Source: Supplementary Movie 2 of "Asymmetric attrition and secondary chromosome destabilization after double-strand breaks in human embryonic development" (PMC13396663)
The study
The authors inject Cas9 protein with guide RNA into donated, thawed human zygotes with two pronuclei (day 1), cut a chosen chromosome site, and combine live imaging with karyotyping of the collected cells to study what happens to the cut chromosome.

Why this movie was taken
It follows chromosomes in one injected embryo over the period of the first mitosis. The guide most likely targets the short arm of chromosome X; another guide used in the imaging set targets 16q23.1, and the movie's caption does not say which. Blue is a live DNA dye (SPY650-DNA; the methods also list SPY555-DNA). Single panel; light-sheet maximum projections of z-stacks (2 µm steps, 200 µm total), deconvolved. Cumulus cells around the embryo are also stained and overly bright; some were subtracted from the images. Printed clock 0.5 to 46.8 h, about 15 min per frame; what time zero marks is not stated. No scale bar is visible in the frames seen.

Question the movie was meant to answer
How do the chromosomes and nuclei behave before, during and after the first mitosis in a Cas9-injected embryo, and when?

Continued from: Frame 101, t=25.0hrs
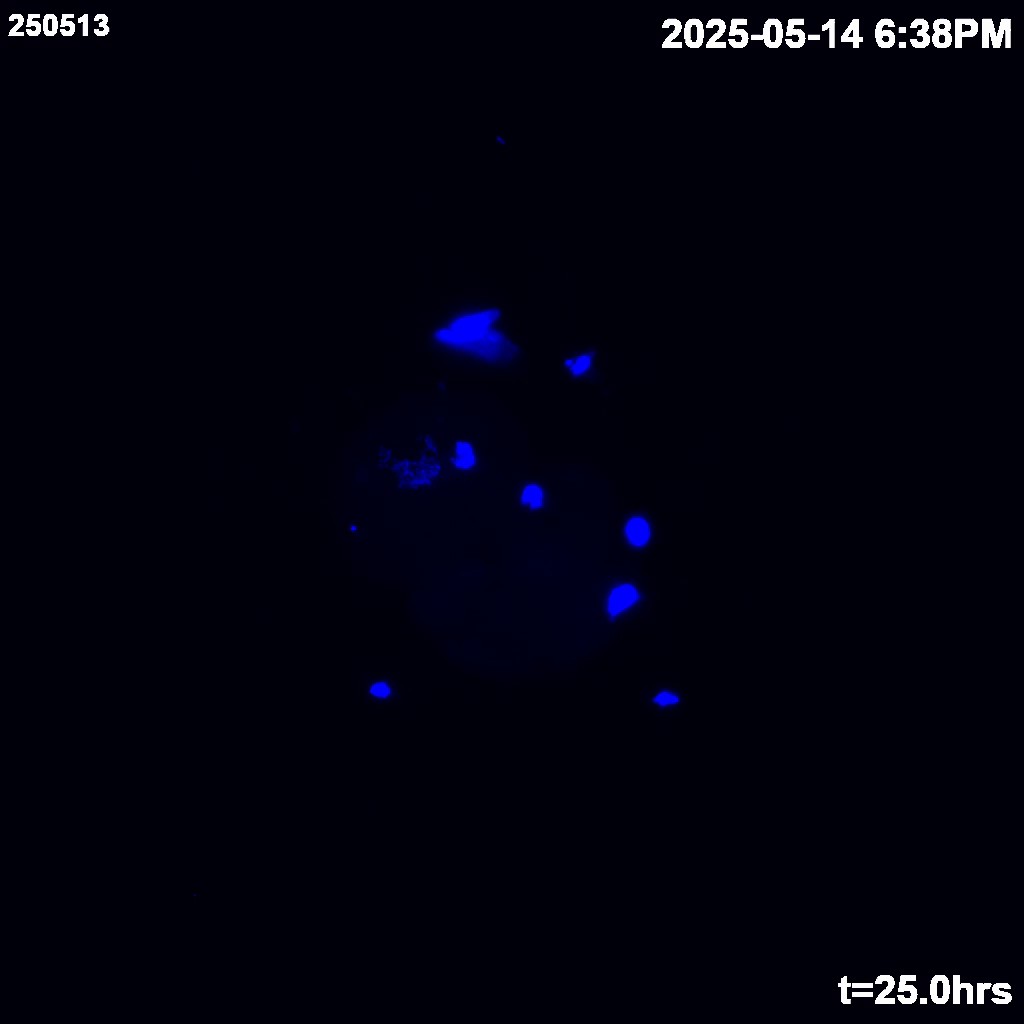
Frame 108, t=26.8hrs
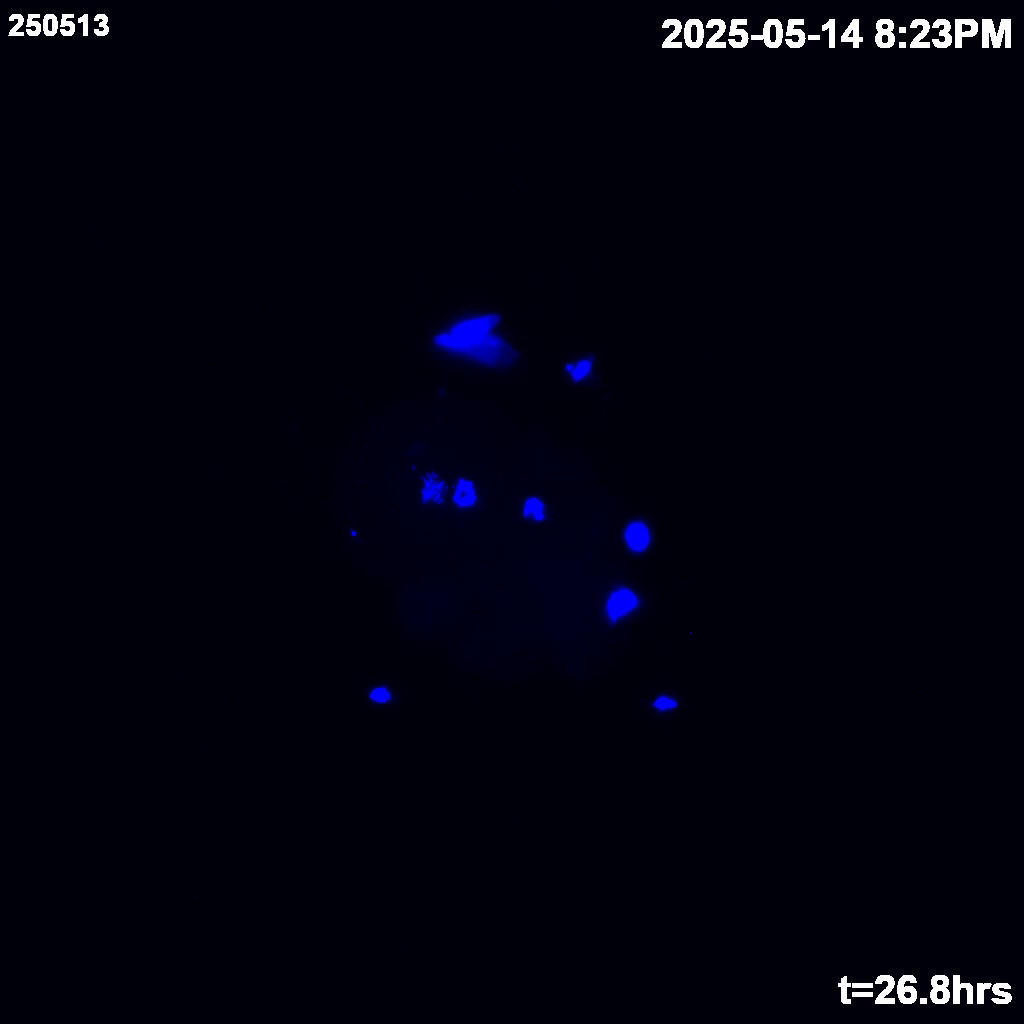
A nucleus of the embryo is in prometaphase, its chromosomes gathering as a spindle would gather them. The loose field of grains stays broad until about t=25.5. It tightens by t=26.0 into a cluster with rods trailing toward the outer margin, and by t=26.8 these rods have joined a small, bright clump with short projections. Progressive gathering like this is hard to explain by turning, so the diffuse body was most likely a pronucleus that has lost its envelope, and this could be the first mitosis.

A small speck and a faint hazy patch remain outside the clump on the outer side. The speck could be an uncongressed chromosome or an acentric piece from the Cas9 cut, which the dye cannot tell apart; the haze is too diffuse to be a condensed chromosome.

The compact body, now ring-like with a dark centre, has closed the gap and lies against the clump. Two genomes being drawn onto one spindle would come together this way, but it could still be a polar body until the two visibly merge.

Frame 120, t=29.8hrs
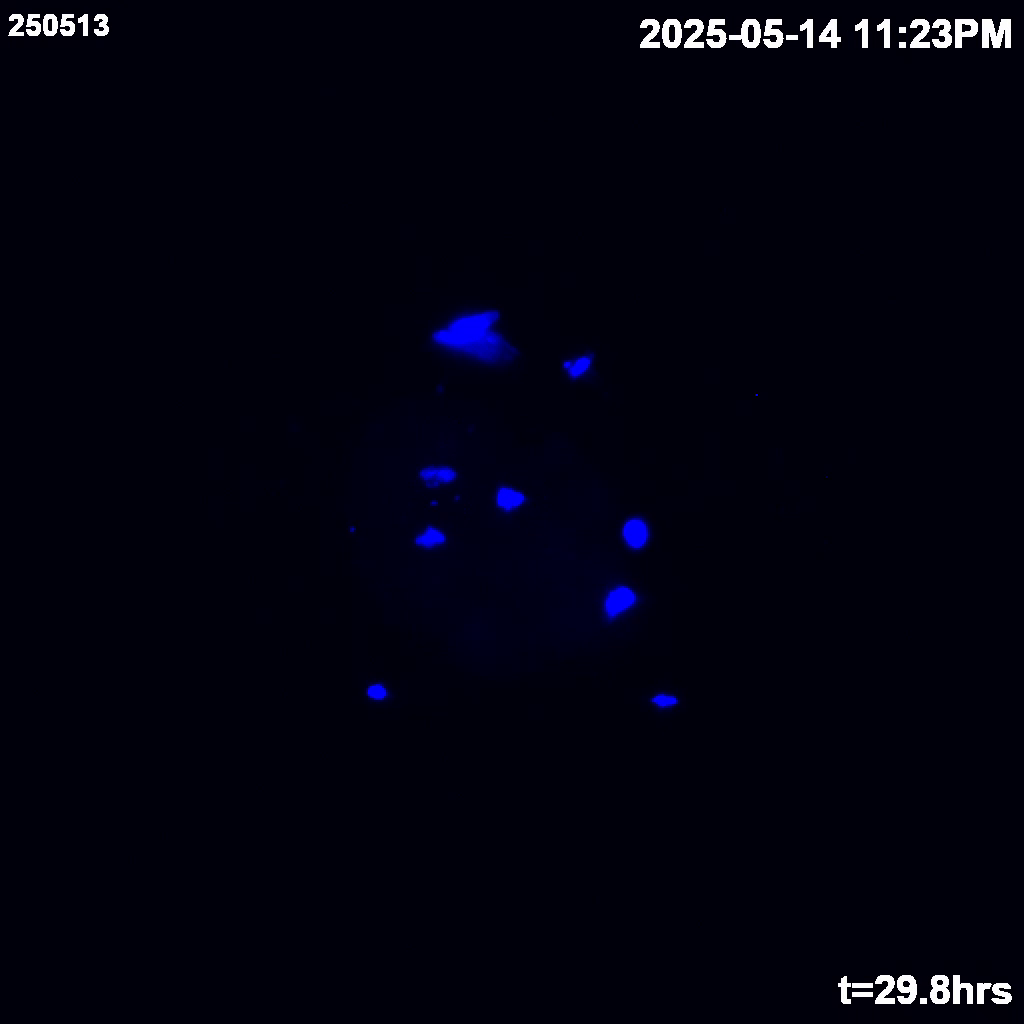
The embryo brings both genomes onto one spindle and enters anaphase, almost certainly of its first mitosis. The compact body touches the rod cluster at t=27.0 and the two are one mass of condensed chromosomes by t=27.2; no separate compact body reappears, so the pair were most likely the two pronuclei. The chromosomes form a rough plate by t=27.8, which tightens through t=28.8 as spindle attachments presumably mature. The sister sets separate by t=29.2 and are about twice as far apart at t=29.8. The diffuse pronucleus collapsed between about t=25.5 and 26.0, so anaphase came some three hours or more later; other human zygotes take a median of 135 minutes from pronuclear envelope breakdown (PMC9643329).

Segregation is not clean. Two pieces lag between the sets through t=29.8. A third lies just off the plate at t=27.8 and moves steadily outward, to about one plate-length away by t=29.0, staying beyond the nearer set in anaphase. Whole chromosomes with faulty attachments could lag. A piece pushed outward beyond the spindle is what an acentric arm from the Cas9 cut might do, but an unattached chromosome would look the same. The mobile nucleus takes no part.

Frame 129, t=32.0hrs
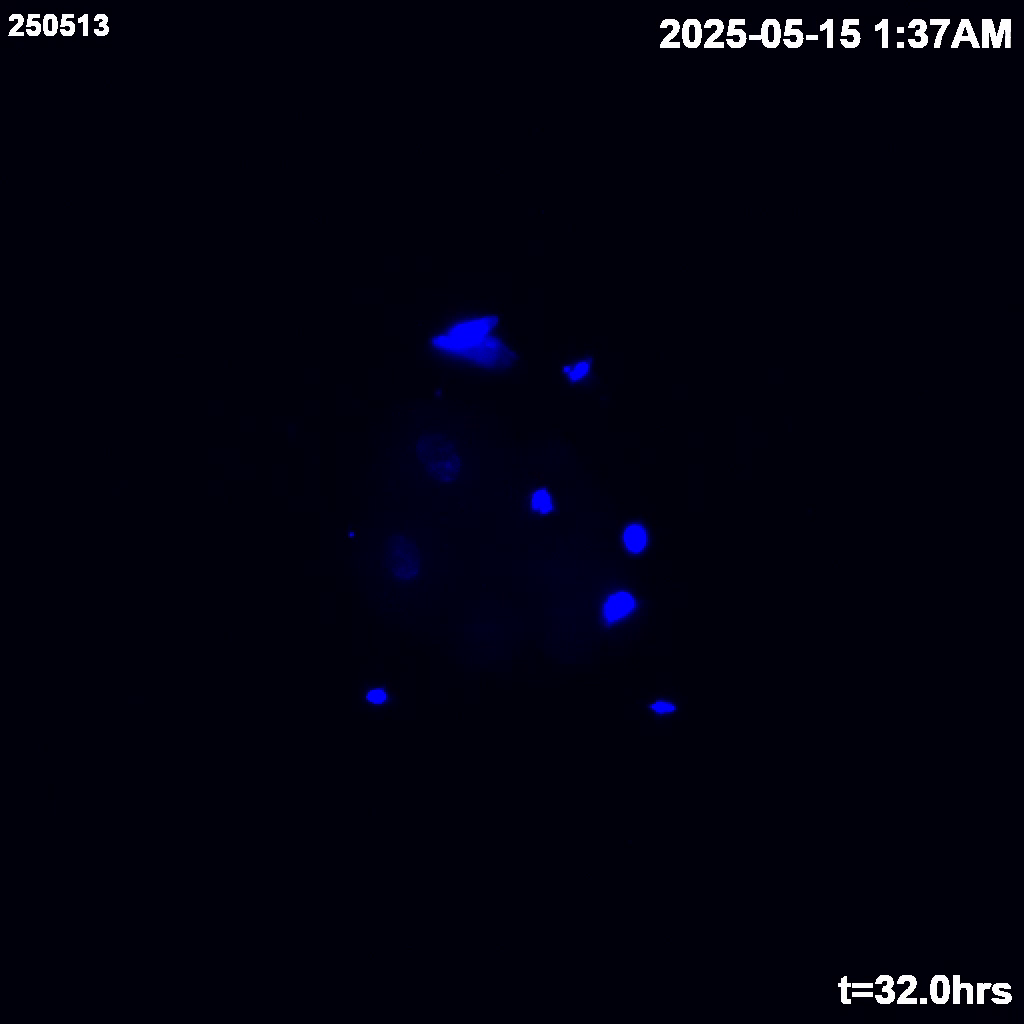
The embryo leaves mitosis, builds two daughter nuclei and starts to cleave. The chromosome sets separate rapidly to more than twice their earlier spacing by t=30.0, fitting spindle elongation, and are already loosening. At the same time a deep furrow cuts into the large lobe between them: its margin is smooth at t=29.8 and sharply indented at t=30.0 to 30.5, with a rounded cell outline around each set. By t=30.5 each set is a broad, rounded nucleus with a dimmer, speckled interior, presumably within a re-formed envelope. The nuclei then drift back toward each other, to about two thirds of their greatest spacing by t=32.0, while the indentation becomes shallower. Daughter cells flattening against each other would do this, and so would a furrow that is regressing.

The two lagging pieces do not vanish at once. Both lie between the nuclei at t=30.0 and are dim at t=30.5; one faint, blurred spot remains until about t=31.0. This fits their chromatin loosening, perhaps in small micronuclei, and their later absence from view does not show normal segregation. The outward speck cannot be followed reliably.

No comparable nucleus appears in the other lobes, supporting anucleate fragments and a first mitosis. The mobile nucleus stays compact and moves away.

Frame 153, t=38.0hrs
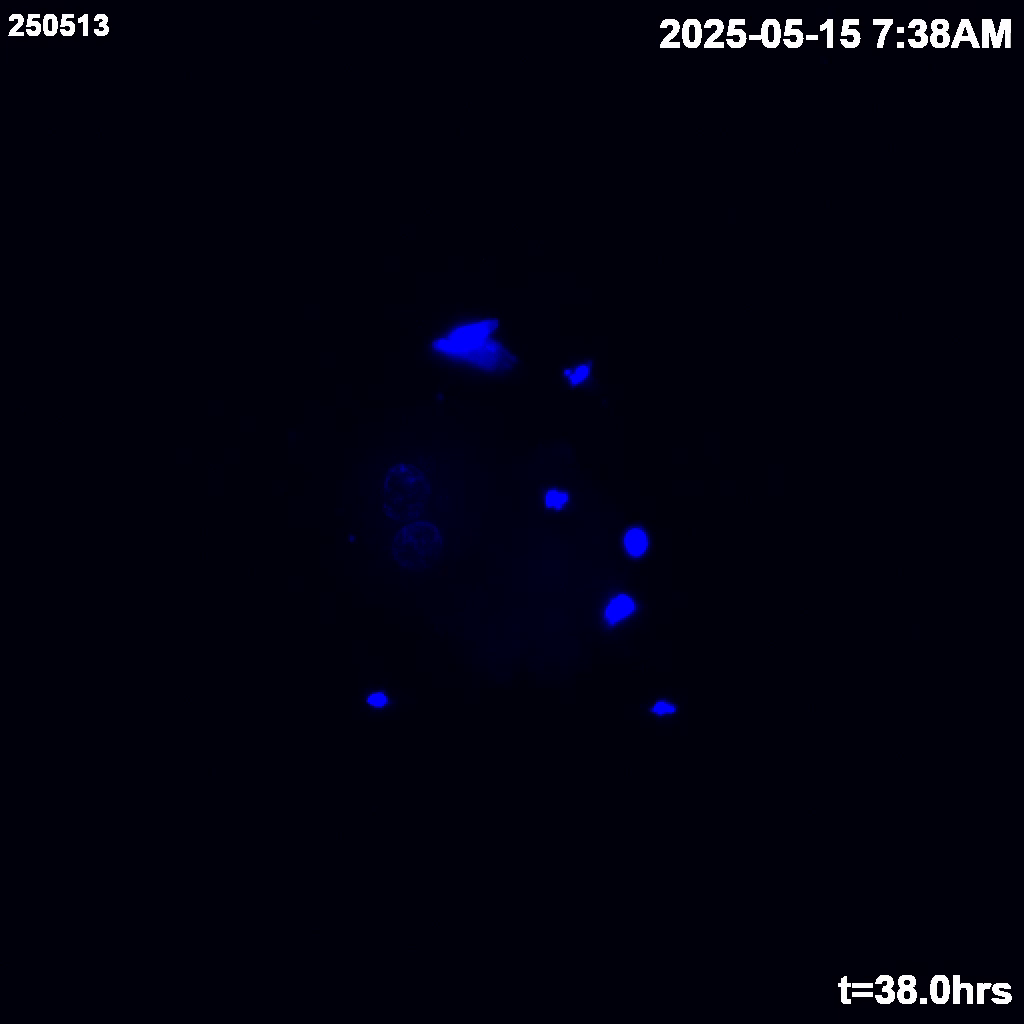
The embryo's two daughter nuclei settle into interphase while the furrow between them disappears. The indentation that marked cleavage shrinks through about t=34, and by t=37 to 38 one round outline encloses both nuclei, with nearly the same size and position as the cell had before anaphase. Furrow regression leaving two nuclei in one cell would explain this well. Two blastomeres pressed together, their boundary hidden without a membrane label, remain possible.

The nuclei enlarge soon after t=32.0; the lower one goes from narrow to round, and by t=38.0 both have a clearer rim, bright clumps and dark interior areas. Chromatin around nucleolar precursor bodies looks like this in other human embryos. DNA replication is probably under way, but the dye pattern cannot show it. The nuclei come closer through t=35.0, part again by t=36.0, then meet or overlap in projection at t=37.0 to 38.0, while the cumulus nuclei barely move.

A faint granular patch lies beside the upper nucleus from about t=35.5 and dims by t=38.0. It could be a loose micronucleus or merely cytoplasm that takes up some dye, so the fate of the lagging pieces remains unknown. The mobile nucleus stays compact and becomes lobed, without dividing.

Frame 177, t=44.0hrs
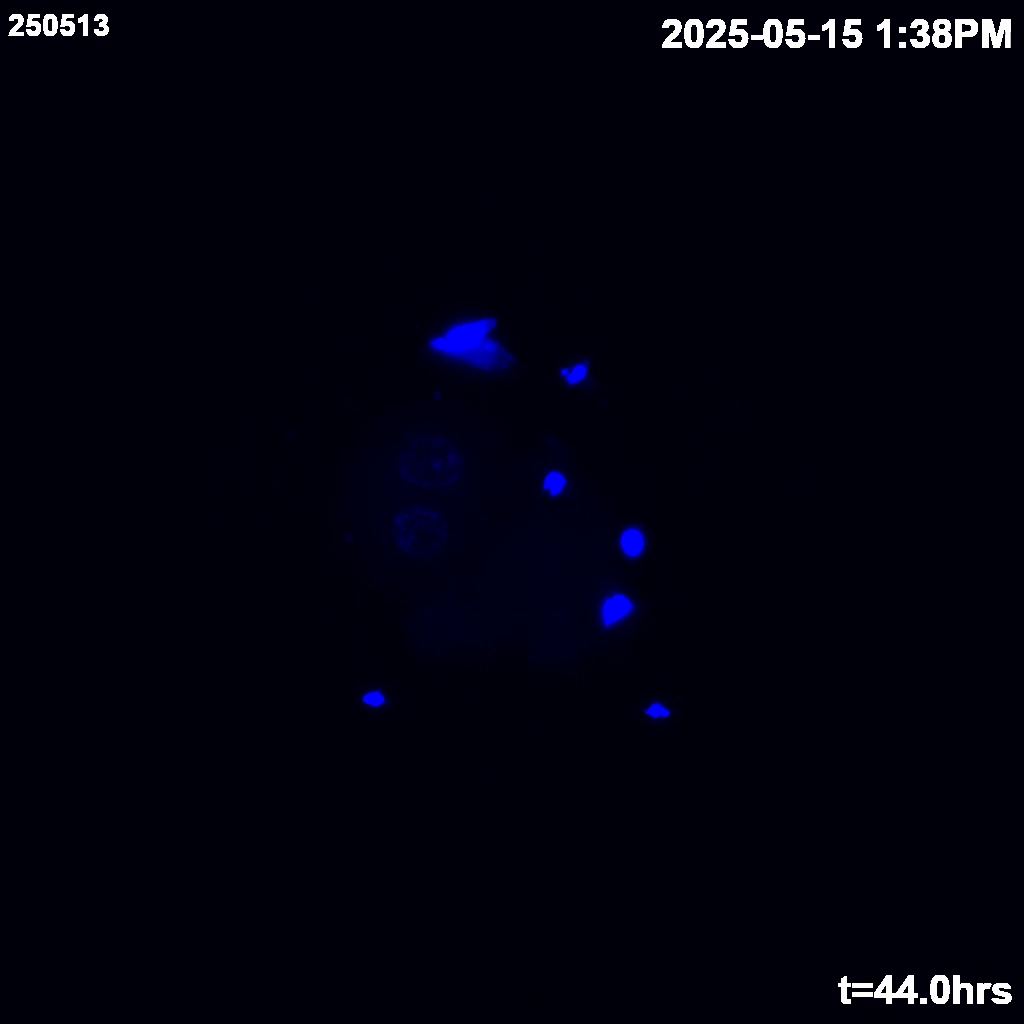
The embryo's two daughter nuclei remain in interphase and enlarge unevenly. The upper one broadens into a wide oval by about t=42.0 and stays that way, while the lower one changes less. Import and chromatin decondensation could swell the upper nucleus, though tilt may add to the difference. Both keep speckled chromatin around darker areas, with no condensation into rods.

About 15 hours have passed since anaphase. In the paper's uncut control embryo one blastomere condenses for its second mitosis about 11 hours after anaphase, and in other human embryos the second cleavage cycle averages about 12 to 13 hours (PMC5081708). This cycle is therefore probably slow or arrested. Unrepaired breaks, missegregated DNA, failed cytokinesis, thawing or imaging stress could each cause that.

The nuclei part gradually, with a gap opening by t=40.0 to 41.0, but one round outline still encloses both and no boundary shows between them. That favours a shared cell, without excluding flattened blastomeres. Neither micronuclei nor nuclei in the other lobes are clear, so the lagging pieces remain unaccounted for. The mobile nucleus drifts one way until t=41.0, then reverses and becomes less lobed, without dividing.

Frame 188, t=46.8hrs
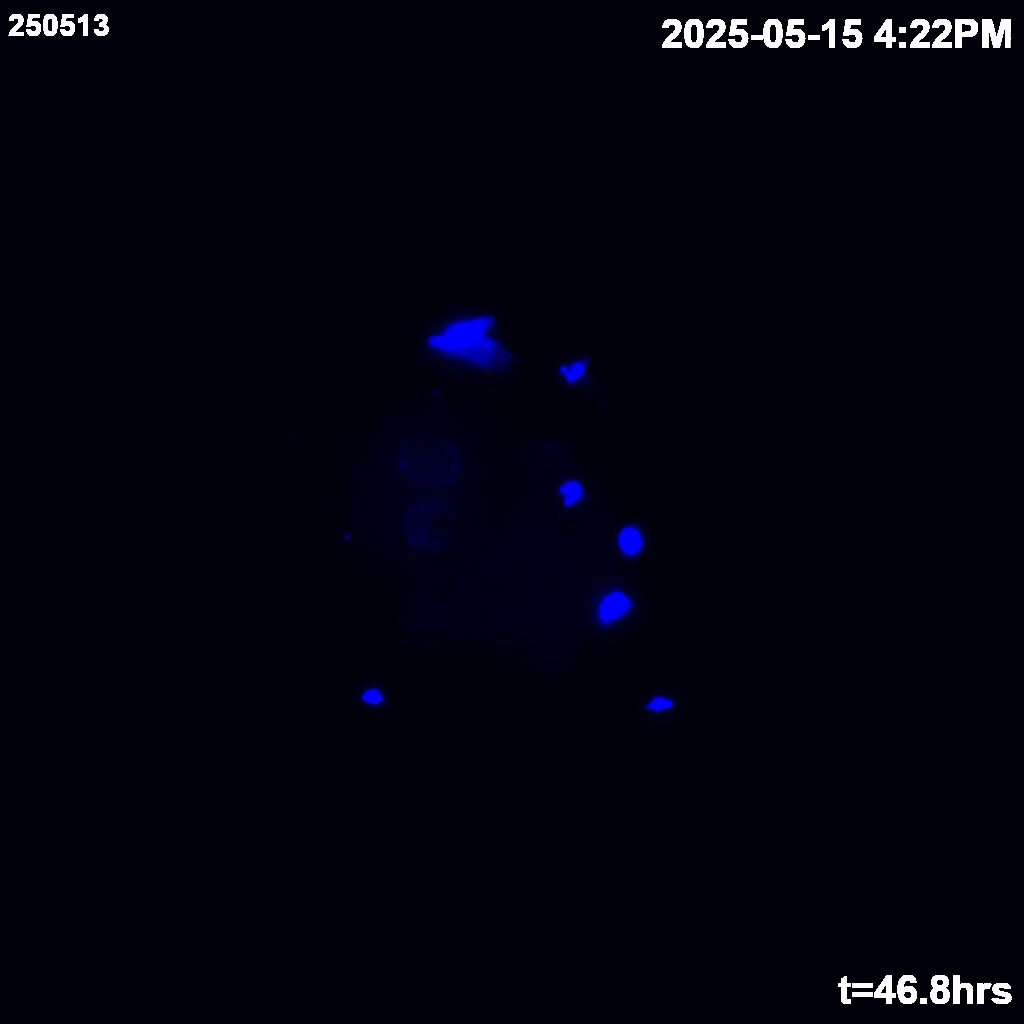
The embryo ends the movie with its two daughter nuclei still in interphase, about 17.5 hours after anaphase, which strengthens the case for a slow or arrested second cycle. Both keep speckled chromatin around dark areas and never condense into rods. The lower nucleus narrows by about t=45.0 and stays narrow, edging toward its partner. Turning or pressure from neighbouring cytoplasm probably explains this better than entry into mitosis. No boundary appears between the nuclei, so completed cytokinesis remains unproven. DNA-damage checkpoint signalling could be holding the cycle, but this movie cannot show it.

The mobile nucleus moves toward the outer cumulus nuclei, fastest between t=45.0 and 45.5, then partly returns. It becomes notched without dividing, so a crawling cumulus cell still fits, though a polar body is possible. A faint patch near its starting position stays behind and could be dim DNA or cytoplasm.

The lagging pieces seen at anaphase never reappear as clear micronuclei, leaving the fate of the cut chromosome to karyotyping.

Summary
The one-cell embryo keeps its parental genomes in two pronuclei, then must condense and gather both on a spindle to share them between daughters. Cas9 cutting can leave an arm without a centromere, which the spindle cannot attach normally. Two DNA bodies, one compact and one diffuse, stay paired for a day; because both join the plate, they are most likely the pronuclei. Meanwhile the cytoplasm lengthens near t=6, becomes lobed from about t=9.5 and is most deeply cleft near t=22, all without nuclear division, so this is probably fragmentation. The diffuse nucleus coarsens from about t=21 and shows rods by t=25.0, the two bodies merge by t=27.2, and a plate forms at t=27.8 to 28.8. Sister sets separate by t=29.2 with two pieces lagging between them and a third lying outside the spindle. A furrow cuts in at t=30.0 to 30.5 as two nuclei form, then disappears by about t=34. Both nuclei lie within one round outline and stay in interphase through t=46.8.

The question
The movie answers the timing well: condensation by t=25.0, gathering at t=26.8, plate at t=27.8 to 28.8, anaphase by t=29.2, furrow at t=30.0 and two nuclei by t=30.5, with no second mitosis by t=46.8. Segregation was not clean, and the lagging pieces stay faintly visible to about t=31.0, but the dye cannot say whether they are cut arms or whole chromosomes. The authors' caption calls the end a two-cell stage; a furrow supports this, but its loss leaves completed cytokinesis uncertain. The paper's uncut control enters first anaphase at t=7.2 on its own clock, and another blastomere mitosis starts about 11 hours later. This embryo is slower at both steps, although its age at time zero is not stated. One embryo cannot put the blame on Cas9: in other work about a quarter of bipolar first anaphases in human embryos without Cas9 have lagging chromosomes (PMC9643329).

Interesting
The two presumed pronuclei differ from the first frame: one is compact and bright, the other diffuse and later granular, and only the diffuse one is seen condensing into rods. Parental chromatin may differ in replication or condensation, or the compact one may be damaged. I am confident of the difference, less of the cause. Parental histone marks and a replication label in sibling zygotes would test it.

The cytoplasm is lobed about 20 hours before anaphase, and the extra lobes never show a nucleus. Fragmentation during a long delay before mitosis would explain this; in other embryos it can begin at the pronuclear stage (PMC11092204). A membrane label with brightfield imaging, and sequencing each lobe, would settle it.

The furrow forms and is lost within about four hours, and the outline returns to nearly its size before anaphase around both nuclei. Furrow regression, known from other human embryos as reverse cleavage (PMC9356443), could follow from DNA trapped between the sets, but flattened blastomeres could hide a boundary. My confidence is moderate. A membrane label would decide, and γH2AX and p53 staining would test whether a damage checkpoint holds the nuclei in interphase.

